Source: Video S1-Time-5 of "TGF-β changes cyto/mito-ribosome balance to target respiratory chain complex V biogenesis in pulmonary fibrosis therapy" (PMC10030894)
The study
The authors study pulmonary fibrosis, using patient blood, a bleomycin mouse model and cultured lung cells. In the cells they ask what the signalling protein TGF-β does to mitochondria, the respiratory chain complexes and protein synthesis.

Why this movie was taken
It belongs to a set of five 3D views and five time series accompanying the mitochondrial morphology experiment, in which human alveolar epithelial A549 cells were treated with different concentrations of TGF-β1 for 48 hours and imaged by structured illumination microscopy (OMX, ×60 oil objective). Green is mitochondria. The blue marker is not identified in the available text. This is the fifth time series; the series probably follow the TGF-β1 concentrations, but the dose here is not stated, and A549 is inferred from the matching figure. Single panel, one cell; the printed clock runs from 0 to 60 sec; the interval between images is not given. Scale bar 10 µm.

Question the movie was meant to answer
What shape and arrangement do the mitochondria have in this cell, and do they move or change over one minute?

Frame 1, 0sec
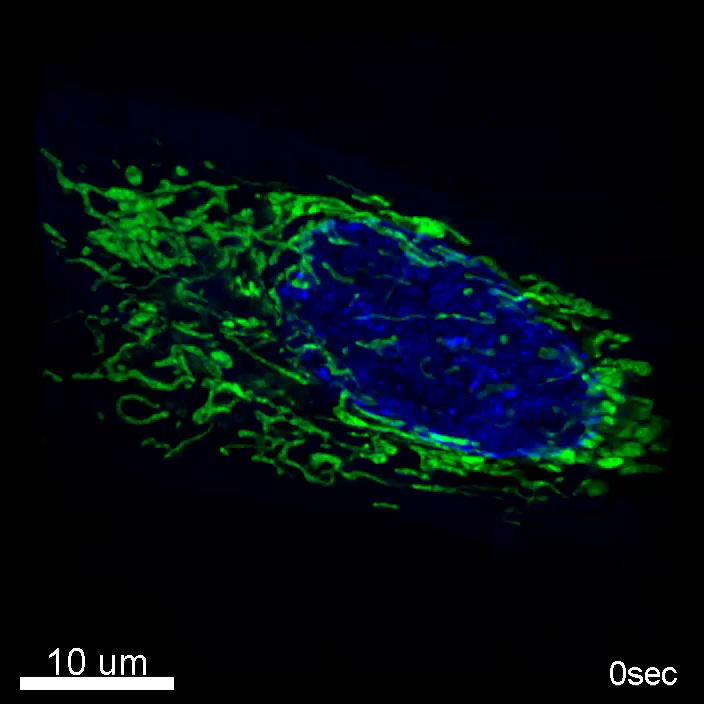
The mitochondria of this cell, probably a human alveolar epithelial A549 cell after 48 hours in TGF-β1, form a mixed population of branched tubules, loops and short or rounded bodies packed around an oval compartment about 23 µm long. That compartment is almost certainly the nucleus, although its marker is not identified. In cultured cells generally, mitochondria travel along microtubules, fuse through mitofusins and OPA1, and divide through DRP1; the balance sets how connected the network is and tends to shift with respiratory state and stress. The study asks whether TGF-β disturbs mitochondria and their respiratory complexes, and this minute of imaging can show movement, fusion or division, but not respiration itself.

At the start, the cell keeps most of its network in the broad cytoplasm at one end of the nucleus, where long tubules branch and curl. The largest free loop is an open horseshoe whose two tips stand more than half a micrometre apart. Along the nuclear flanks tubules run parallel to its edge, squeezed into thin cytoplasm. A few lie over the nuclear area, above or below it, including a long thread whose far end already hooks back on itself and a small ring about 1 µm across with a tapered tail. At the opposite pole mitochondria are mostly short, plump bodies, which could be fragmented or swollen, or tubules seen end-on. The network is therefore not wholly fragmented, but one frame without an untreated cell cannot show a TGF-β effect.

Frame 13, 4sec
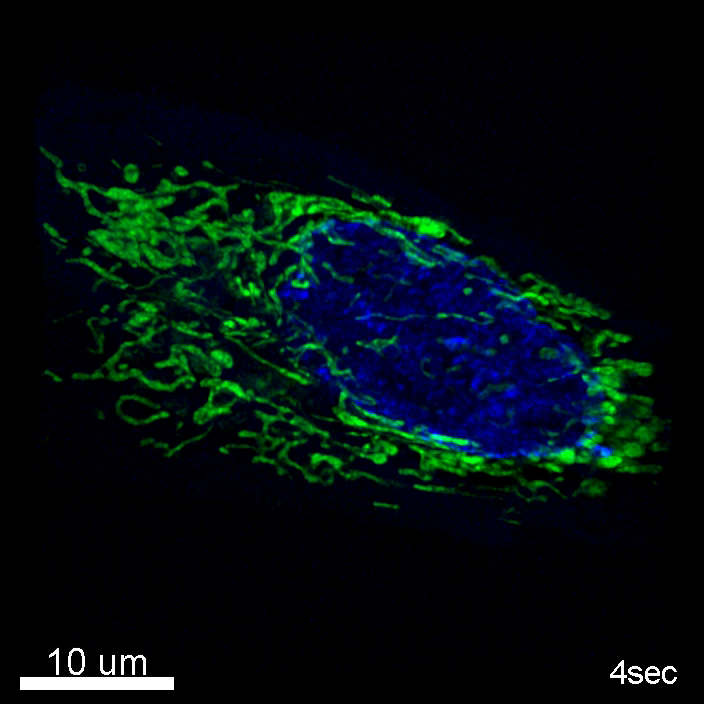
Most mitochondria hold their place and their connections over these four seconds: the large open loop, the branched tubules in the broad cytoplasm and the thread over the nuclear area are all still recognisable. In other cultured cells, motors can carry mitochondria at roughly 0.1 to 1 µm per second, so sustained transport could have shown as a shift of up to a few micrometres. Most of this network is therefore probably tethered or caught in crowded cytoplasm, its tubules only flexing slightly. The small mitochondrion over the nucleus keeps its tapered tail and its ring, one side of which is thick and the other a dim arc. Its outline looks sharper than at the start, but the first image is coarser, so this is not evidence that the organelle changed shape.

At the pole with the rounded mitochondria, a compact spot of the unidentified marker, about 1 µm across, appears just outside the nuclear edge at about 2 seconds and persists. It could be a dye-containing vesicle moving into the imaged volume; that speed argues against a change in the nucleus itself.

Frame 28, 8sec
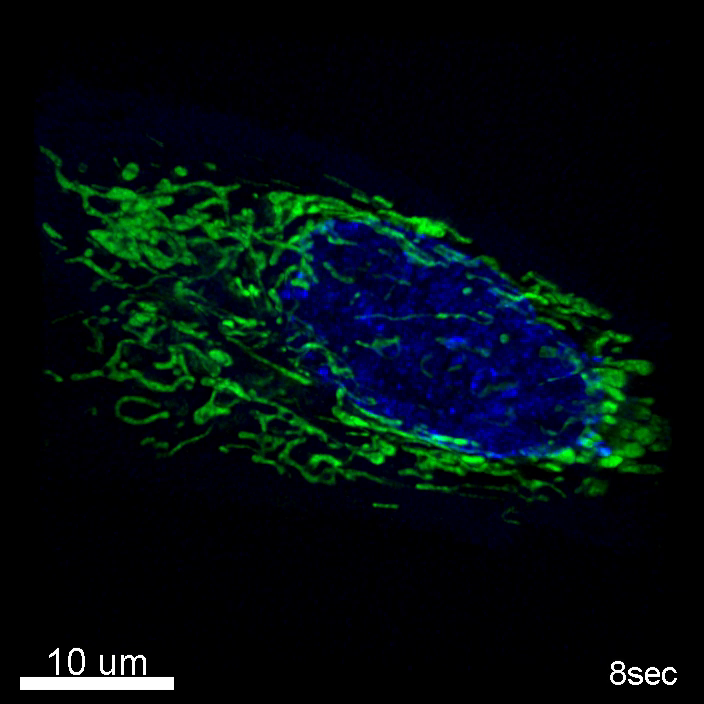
The network keeps its architecture for another four seconds, with only local bending. The large open loop, the main branches and the long thread over the nucleus stay in place, and even a short isolated mitochondrion at the cell's edge moves less than 0.1 µm. Being unconnected to the network therefore does not by itself make a mitochondrion mobile here; this one is probably anchored or between transport runs.

The clearest change is in a short C-shaped mitochondrion over the nucleus: between 6 and 8 seconds one of its arms swings outward and the curl opens. In other cells, KIF5B pulls thin tubules out of mitochondria along microtubules (PMC7478960), so a local pull on this arm is possible, although relaxation of a bent tubule or tilting could look the same. The small ring nearby keeps its shape, its dim arc becoming a little clearer, and no fusion or division follows.

Near the cell's lower edge, a tiny mitochondrion holds a hooked shape without travelling. The spot of unidentified marker stays beside the nucleus, so if it is a vesicle, it has paused.

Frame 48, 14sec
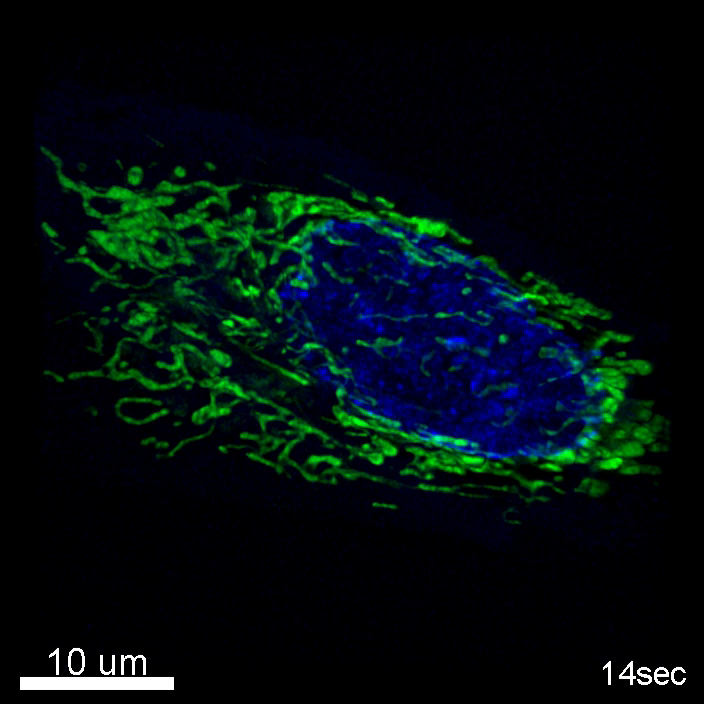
The network still keeps its architecture over these six seconds: the main branches stay in place, while mitochondria in the broad cytoplasm flex locally. The large loop flattens slightly but stays open, its two tips still well apart. A rounded mitochondrion near the upper cell margin shifts by only about 0.15 µm, which suggests jostling on a tether rather than a motor run.

Over the nucleus, the long thread briefly reaches out. Its dim part extends at 10 to 12 seconds until it almost touches the brighter part beyond, then draws back by 14 seconds to leave a gap of about 0.4 µm. The thread is therefore probably two mitochondria lying end to end, and this approach looks like a contact that did not become a lasting fusion. The C-shaped mitochondrion keeps straightening its free arm, and the small ring keeps its outline.

The spot of unidentified marker is gone by 10 seconds, so its pause was brief. A vesicle passing through the imaged volume still fits, though loss of its dye is possible; the nucleus itself keeps its outline.

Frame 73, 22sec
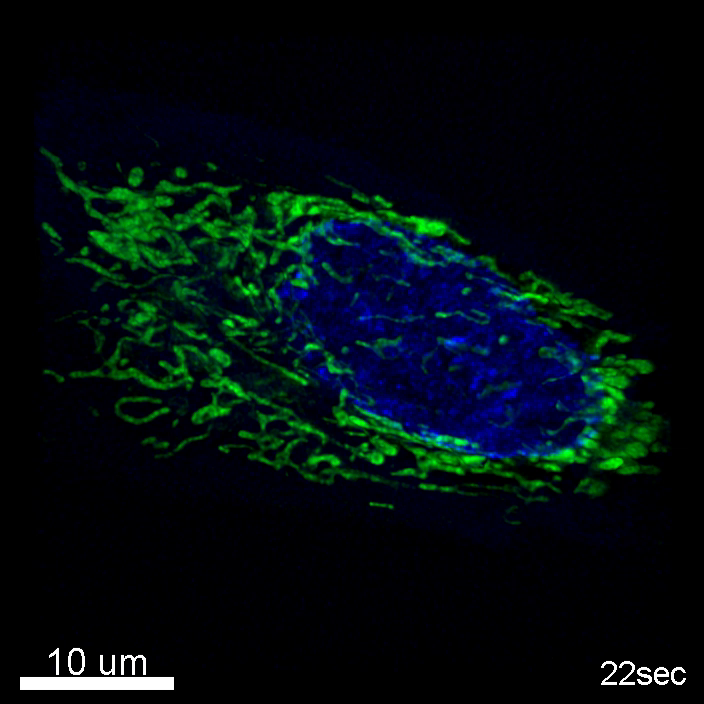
The mitochondria still bend in place rather than travel, and the clearest new event is a fine bridge over the nucleus. The C-shaped mitochondrion has straightened its free arm toward a neighbour, and from 20 seconds a faint strand spans the remaining gap, clearer at 22 seconds. A thin tubule pulled out along a microtubule could do this, and it could prepare a fusion. The strand is much dimmer than either body, however, and could be a very thin tubule or two tips overlapping in depth, so continuity is unproven.

The long thread's hooked end tightens into a hairpin, its returning arm lengthening slightly to a little over 1 µm. The hook was there from the start, so this is adjustment of an existing fold. The gap along the thread persists. The small ring beside it keeps its outline.

In the dense cluster away from the nucleus, tubules shift enough to turn a rounded gap into a narrower one, while the large free loop stays open. The short mitochondrion at the lower edge slides only about 0.2 µm, which still fits anchoring.

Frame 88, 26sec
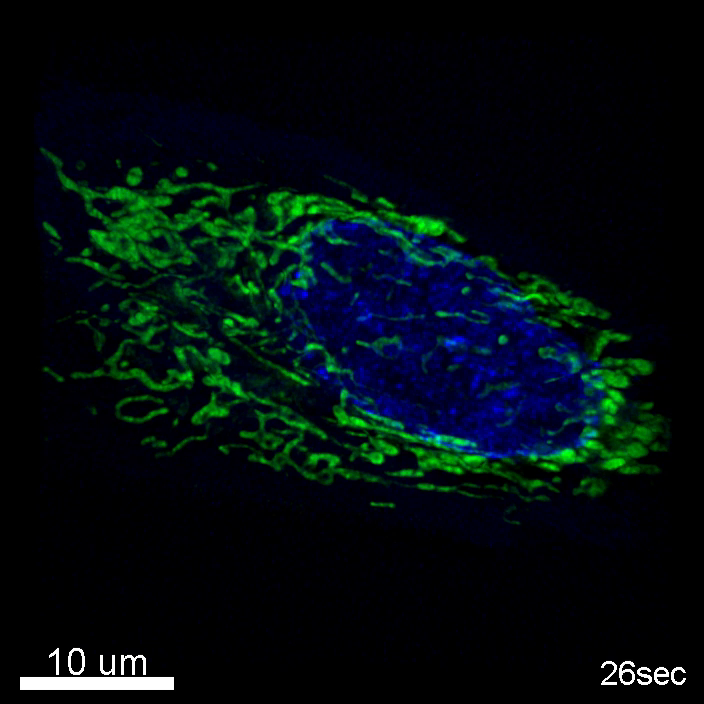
One connection in the network comes apart while the rest flexes in place. In the broad cytoplasm beyond the large loop, a thin strut has joined a plump mitochondrion to the tubule above it since the start. It has been dimming, and by 26 seconds a clear dark gap separates it from that tubule, leaving a short stump. DRP1-driven division at the narrow neck would produce this, but two tubules that merely overlapped in depth and slid apart would look the same, so division is possible rather than shown.

Over the nucleus, the faint bridge from the C-shaped mitochondrion to its neighbour persists, and the small ring remains closed. A ring this lasting is not a neighbour passing by; it may be a tubule fused on itself or a cup with a thin centre. Ring shapes occur in other cells under hypoxic stress (PMC12377718), but one example here cannot show stress.

Near the upper margin, a tubule gains a thin tip reaching about 1 µm toward the nucleus, perhaps pulled along a microtubule or simply tilting into the imaged volume. The hairpin keeps its fold, and the isolated mitochondrion at the lower edge remains almost stationary.

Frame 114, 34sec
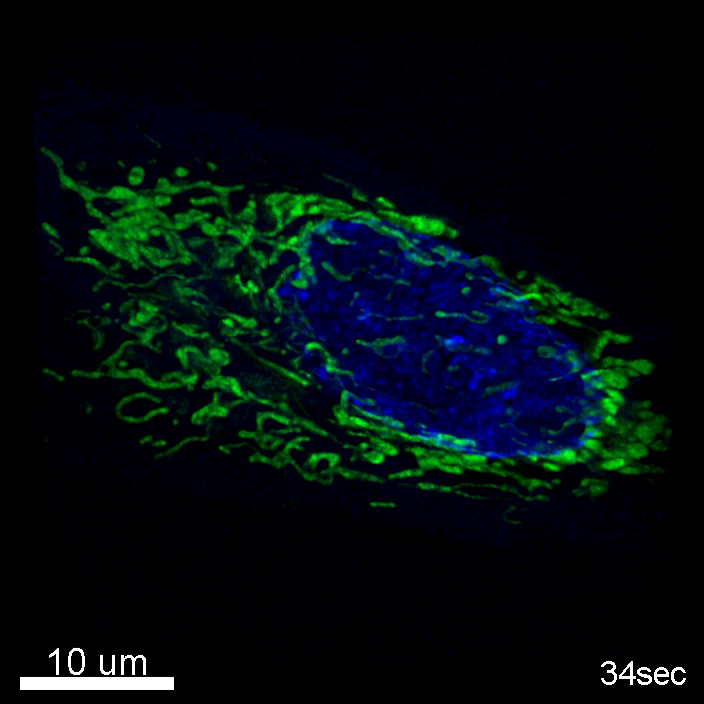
A thin mitochondrion appears to link up with a neighbour. Beside the rounded-mitochondria pole, a needle-like mitochondrion lying over the nucleus has until now been separated from a crescent-shaped one by a gap, crossed at most by faint beads. At 30 seconds a continuous strand joins them and it is still there at 34 seconds, while the needle's far tip draws toward the crescent. End-to-end fusion would explain this. So would a tubule drawn out from the crescent earlier, too thin in the middle to see, that is now retracting; in other cells such tubules extend and retract along microtubules (PMC7478960). Without a test of shared contents, fusion is not shown.

The strut that parted in the broad cytoplasm stays apart. The small ring over the nucleus remains closed as its thicker side lengthens, and the C-shaped mitochondrion keeps its faint bridge.

The tubule near the upper margin loses the thin tip it had extended toward the nucleus, shortening by about 1 µm, as if a motor pull had been released, although tilting would look alike. The hairpin keeps its fold, and the isolated mitochondrion at the lower edge stays put.

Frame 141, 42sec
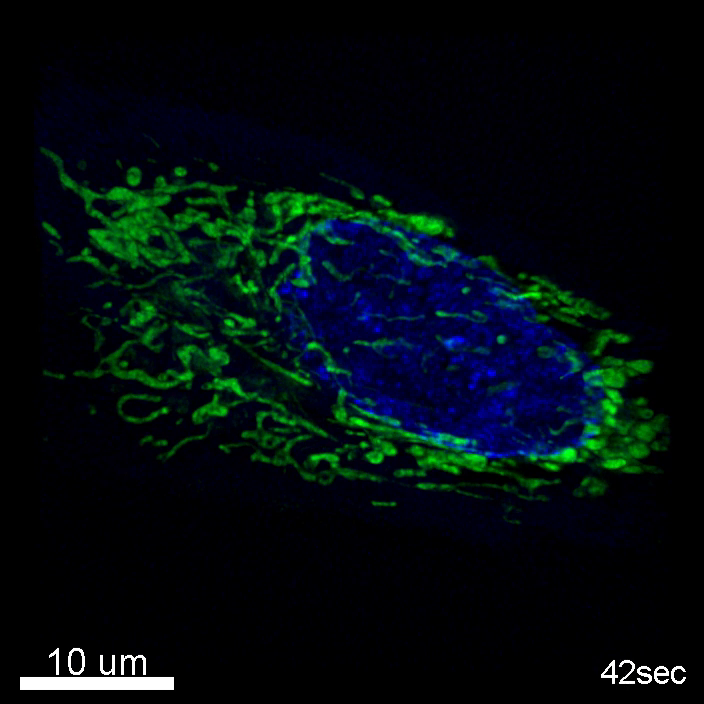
Two small structures over the nucleus change how they close on themselves. The small ring opens: from 38 seconds its arc no longer meets the end away from the tapered tail, and that end trails outward while part of the arc remains. A fused ring may have broken, or a tubule whose ends were only touching may have uncurled; rolling out of the imaged volume is also possible. The hairpin does the reverse for a moment: at 36 to 40 seconds its tip meets its own shaft and encloses a tiny eye, but by 42 seconds it is open again. This was probably a passing contact rather than a lasting fusion.

The needle-like mitochondrion stays joined to the crescent and its far tip draws in by about 0.7 µm in eight seconds, so a retracting tubule fits as well as absorption after fusion. A tiny round mitochondrion less than 1 µm beyond the opened ring's tail, there from the start, keeps its place and size, so it is not a fragment shed by that tail.

In the broad cytoplasm the large loop is still open, its tips about 0.9 µm apart. The isolated mitochondrion at the lower edge again barely moves.

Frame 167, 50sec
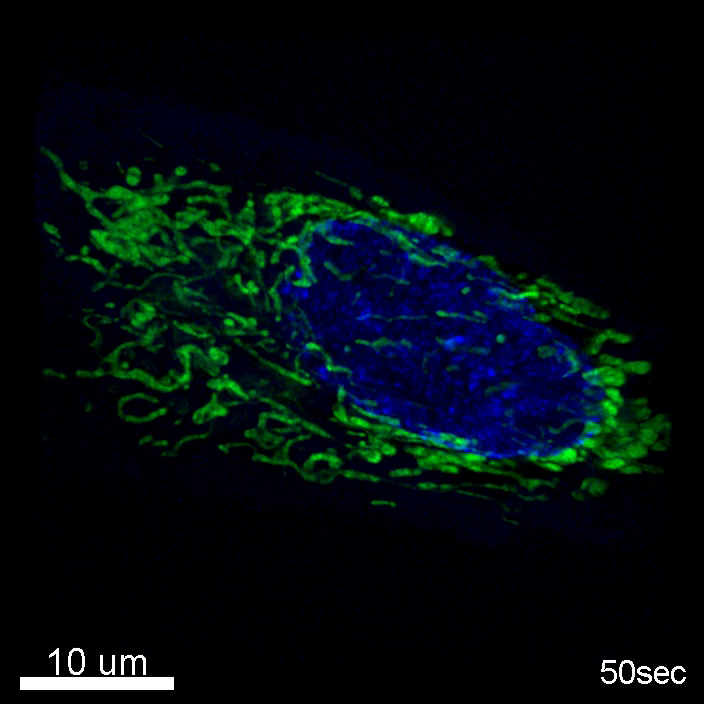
The mitochondria keep flexing in place, and some of the clearest bending is now in the broad cytoplasm and beneath the nucleus. There, an arched tubule near the lower nuclear flank bows into a rounder, more open loop from about 46 seconds. Its neighbours hardly move, so a local pull or slackening on that tubule is more likely than flow of the whole cytoplasm. Its ends may only overlap, so the loop does not establish fusion.

The tiny hooked mitochondrion at the lower cell edge gives up the inward hook of its upper arm; by 48 to 50 seconds a faint strand runs from that end toward a nearby thread instead. The strand may be a fine tubule reaching out, or a neighbour that has come into the imaged volume.

Over the nucleus, the former ring stays open. Its tail stretches about 0.3 µm toward the tiny round mitochondrion by 46 to 48 seconds and draws back by 50 seconds without lasting contact, a small reversible pull. The needle-like mitochondrion is now only a short spur on the crescent, and its shortening has slowed. The faint bridge from the C-shaped mitochondrion is still present at 50 seconds. The hairpin keeps its fold, and the large loop in the broad cytoplasm stays open.

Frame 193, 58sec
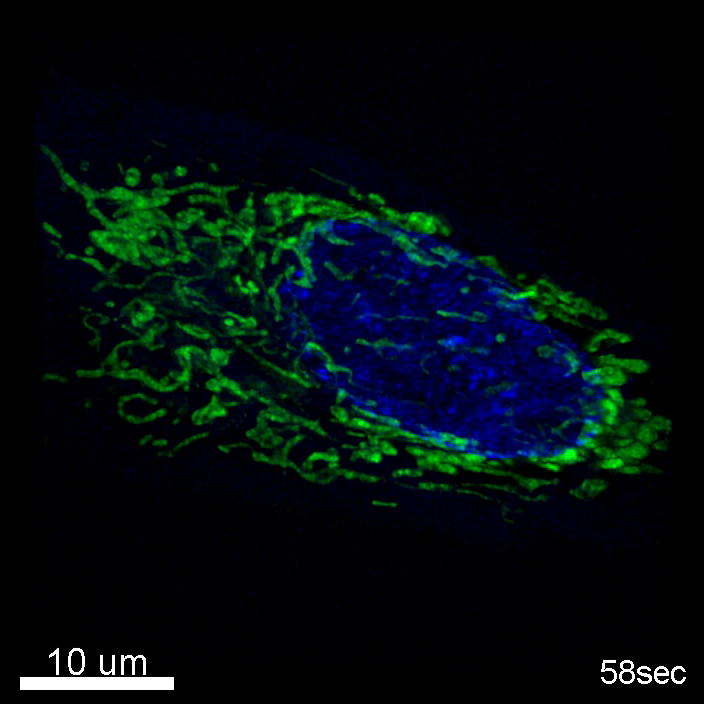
A fine link over the nucleus breaks, and a patch of network fills in. By 52 seconds the faint bridge between the C-shaped mitochondrion and its neighbour is gone, after about 30 seconds, and the C-shaped body curves back. That suits a thin tubule that let go, or a transient contact, better than completed fusion. In the broad cytoplasm beside the lower nuclear flank, a patch of branched tubules broadens from about 54 seconds, its dark gaps closing so that it looks more like a sheet by 58 seconds. The tubules may be flattening or swelling, a sheet-like part may be turning into the imaged volume, or the repeated illumination may be affecting them; the rest of the broad cytoplasm does not show it.

The tiny mitochondrion at the lower cell edge keeps the faint strand toward the nearby thread while its lower arm shortens. The needle's remaining spur stays on the crescent, and the hairpin, the open large loop and the parted strut persist.

Nearly a minute of imaging thus shows a mixed network whose parts barely relocate, with one apparent parting and one apparent joining that remain unproven. In HeLa cells fusion and division can follow each other within tens of seconds (PMC3359327), so events on this scale are plausible. Whether TGF-β1 restrains movement cannot be judged without an untreated cell.

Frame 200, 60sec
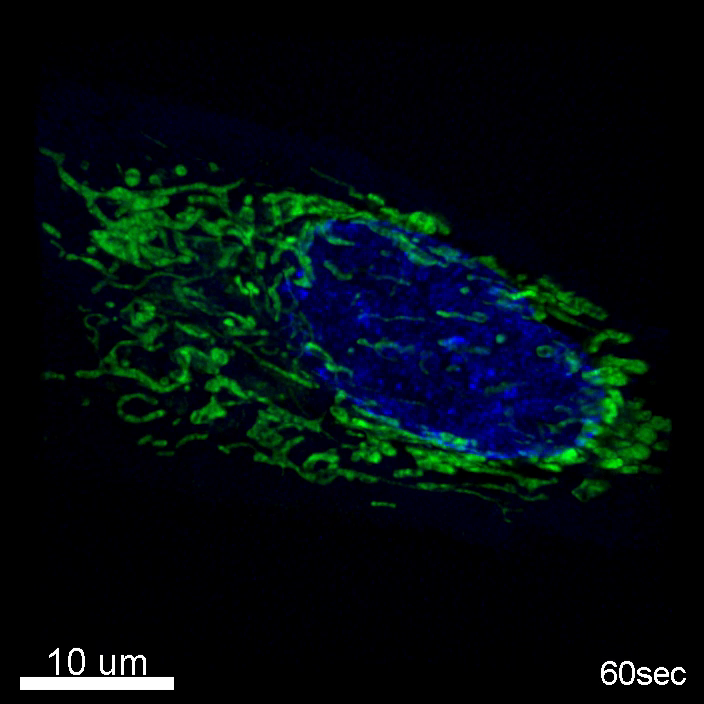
The mitochondria end the minute anchored and flexing. In these last two seconds the clearest bend is at the far edge of the broad cytoplasm, where the end of the longest branch kinks sideways while its base stays put, as if its tip were pulled locally. Near the large open loop, a thin tubule separates cleanly from a dimmer short piece at its end. The two had touched and parted several times over the minute, so they are probably neighbours lying end to end rather than a fresh division. The sheet-like patch beside the lower nuclear flank fills in a little more. The tiny mitochondrion at the lower cell edge hardly changes, still joined by a faint strand toward the nearby thread.

Over the nucleus near the rounded-mitochondria pole, one small mitochondrion again shows a dim centre, resembling a ring about 1 µm across. It could be a curled or cup-shaped body, and tilting could look the same. The hairpin and the nearby tiny round mitochondrion persist.

Over the minute, this cell therefore keeps a mixed network of tubules, loops and short bodies that change shape locally but barely relocate. Fusion and division remain unproven, and neither a TGF-β1 effect nor respiratory function can be read from this cell alone.

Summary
Mitochondria in cultured cells form networks that motors pull along microtubules, while fusion and division set how connected they are. In this cell, probably an A549 cell after 48 hours in TGF-β1, branched tubules and loops fill the broad cytoplasm at one end of the presumed nucleus. Tubules run along its flanks, and short, rounded bodies crowd the opposite pole. This layout persists from 0 to 60 seconds, so most mitochondria are probably tethered or hemmed in by crowded cytoplasm; an isolated one at the cell edge moves less than 0.3 µm.

Within that layout the mitochondria flex, and a few connections change. A strut between two tubules parts by 26 seconds. A needle-like mitochondrion becomes joined to a crescent-shaped neighbour at 30 seconds and shortens into it. A faint bridge from a C-shaped mitochondrion lasts from about 20 to 50 seconds. A small ring over the nucleus, present from the start, opens at 38 seconds, and the hairpin beside it closes into an eye only at 36 to 40 seconds. The large loop is open throughout. A spot of the unidentified marker appears beside the nucleus at about 2 seconds and is gone by 10. No fusion or division is proven.

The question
The movie answers the question partly. Shape and arrangement are clear at 0 seconds and still recognisable at 60: a mixed network of tubules, loops and short bodies, unevenly distributed around the nucleus. The mitochondria do change over one minute, by bending, small shifts and a few apparent joinings and partings, as the 26, 34, 42 and 60 second frames show; I saw no sustained long-distance transport. New images come only about every two seconds, and tilting or movement through the imaged volume could mimic some changes. Two other series in the set, at doses also not stated, lose similarity to their early images by a comparable or slightly larger amount over the minute. With one cell, an unstated dose and no identified untreated comparison, the movie cannot show whether TGF-β1 caused this form or limited movement, nor does it measure respiration.

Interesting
1. Rounded mitochondria gather at one nuclear pole while tubules dominate the other. This could mean local fragmentation or swelling, or merely tubules seen end-on. The companion 3D view of what appears to be the same cell stretches everything in depth, so it does not settle this. I am confident of the pattern, but not its cause. Finer depth resolution in treated and untreated cells, with a membrane-potential dye, would help.

2. One strut parts at about 26 seconds and one needle-like mitochondrion joins its neighbour at 30 seconds. These could be division and fusion, or tubules sliding past each other and a thin tubule retracting. I am confident that the visible connections changed and have low to moderate confidence in either event. Fast volumetric imaging with tagged DRP1, plus photoactivated matrix protein to test shared contents, would distinguish these.

3. A patch of branched tubules beside the lower nuclear flank broadens and loses its gaps from about 54 seconds, while the rest of the broad cytoplasm does not. This could be flattening, swelling, a sheet turning into view or an effect of the illumination. I am confident of the change but not its cause. Longer imaging at lower light dose, with a membrane-potential dye, would test this.

